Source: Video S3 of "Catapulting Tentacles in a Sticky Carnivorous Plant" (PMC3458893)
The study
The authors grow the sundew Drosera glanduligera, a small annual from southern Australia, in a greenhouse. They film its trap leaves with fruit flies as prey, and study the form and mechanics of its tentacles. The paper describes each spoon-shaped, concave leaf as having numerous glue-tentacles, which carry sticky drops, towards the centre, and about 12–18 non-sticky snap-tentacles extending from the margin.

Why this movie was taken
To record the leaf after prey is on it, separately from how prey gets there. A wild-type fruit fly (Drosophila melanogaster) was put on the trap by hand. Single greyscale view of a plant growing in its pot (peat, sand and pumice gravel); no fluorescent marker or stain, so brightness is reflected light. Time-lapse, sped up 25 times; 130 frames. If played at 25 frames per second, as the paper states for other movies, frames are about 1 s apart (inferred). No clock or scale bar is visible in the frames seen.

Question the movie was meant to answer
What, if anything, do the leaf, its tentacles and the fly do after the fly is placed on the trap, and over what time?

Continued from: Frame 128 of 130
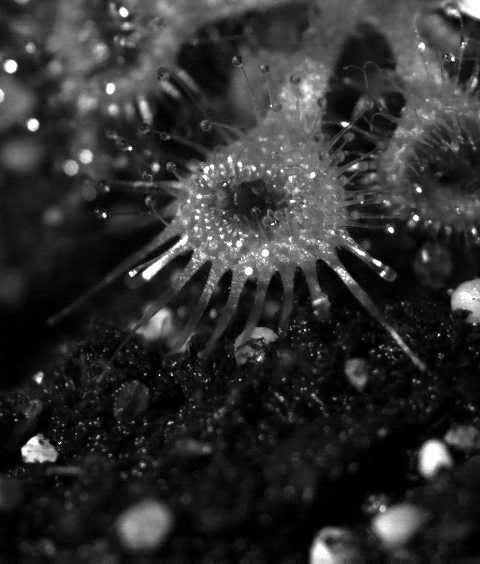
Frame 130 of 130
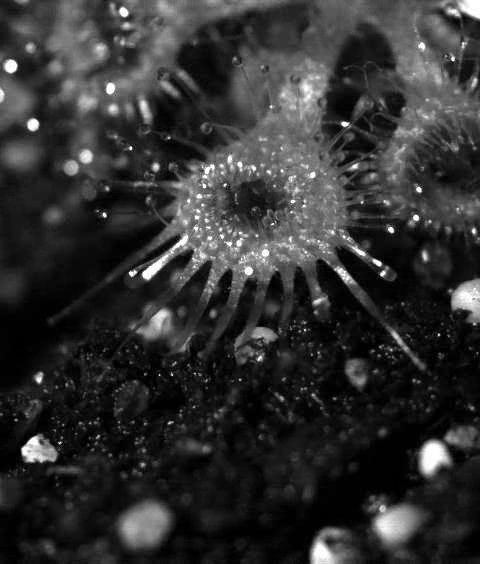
The leaf is still closing when the record ends, about 117 s after the fly appeared (inferred). A rear-rim glue-tentacle keeps carrying its drop down toward the blade in small same-direction steps, and a shorter one on the rear flank creeps inward too, while the fly lies still near the blade's centre. Beside it, a cluster of gland heads on the soil-side edge shifts slightly further over its dark outline. The outer tentacles are therefore still bending after transport has visibly stopped, probably because conducted signals reached them later or their longer stalks take longer to complete the bend.

The snap-tentacles and blade outline remain unchanged. With prey placed by hand, the glue-tentacles started moving the fly within a few seconds, brought it to the bowl's centre in roughly a minute and a half, and then began gathering around it. The fly's own struggling may have helped; the bending mechanism, digestion and any later blade folding lie beyond what this movie shows.

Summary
The sundew leaf works as a sticky bowl whose stalked glands both hold prey and move it. Times are inferred at about 1 s per frame. The fly appears on one flank at frame 13, and within about 5 s it starts to move, probably lifted by glue-tentacles bending beneath it. It travels in an arc: up and toward the rear flank at about 4% of the blade's width per second, slowing to about 1% per second by 20–30 s, then inward and down into the bowl. Recruitment spreads meanwhile. A long-stalked tentacle on the entry flank starts bending at about 29 s, one near the rear rim at about 40 s, those beyond the rear rim at about 47–60 s, and the farthest only after about 70 s. The fly settles near the bowl's centre at about 80–85 s. Gland heads then gather over its edge while outer tentacles keep bending until the record ends at about 117 s.

In other sundews, prey sets off action potentials in the touched tentacle, and it and others nearby then move toward the leaf centre; some tentacles near a fly but apparently not touching it also show calcium signals (PMC9335315). This movie shows bending but not its mechanism. Transport and wrapping should increase gland contact and hinder escape before digestion.

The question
The movie answers it well for the tentacles. Glue-tentacles respond within seconds, move the fly from the flank to the bowl's centre in under a minute and a half, then gather around it (frames 17–45, 77, 94–130). Outer ones are still bending at the end. The visible snap-tentacles stay outward and the blade shows no clear folding (compare frames 1 and 130); in another sundew blade folding takes hours (PMC9335315), so this record is too short to rule it out.

The fly is probably alive and struggling. Leg-like strokes change place while it still lies on the margin (frames 13–20), and later it rounds up and stretches out again within a second or two, reversibly, unlike the one-way stalks (frames 61–71). How much this helps to move it is unclear. Contact beneath it and digestion are not shown.

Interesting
1. Recruitment is staggered and one-sided. Tentacles clear of the prey start in turn from the entry flank along the rear rim, while marginal tentacles toward the neighbouring trap and several soil-side drops do not move at all, although glands inside the bowl there may lean. A conducted signal that travels slowly and fades, or stays within sectors, would do this. I am fairly sure of the pattern, less of the cause. Placing prey on different flanks while recording stalk potentials or calcium would test it.

2. Snap-tentacles stay unfired even though the fly at first lies across some of their stalks and nearby glue-tentacles bend, so the two types may not share a trigger. In two other sundews snap-tentacles respond to touch or food less often than other marginal tentacles, and in this species their snap is irreversible (PMC9740574), so a stricter trigger would make sense. I am confident of the visible posture, but some may already have been spent. Touching snap heads afterwards, and stimulating glue glands alone, would test this.

3. Lifting is fast and lowering is slow. The quick phase could be the first few stalks swinging freely, and the slow one a load shared among many short glands, or the fly's struggles could set the pace. My confidence in the speeds is good, in the reason low. Comparing live flies, dead flies and inert beads, filmed from several angles, would separate these.

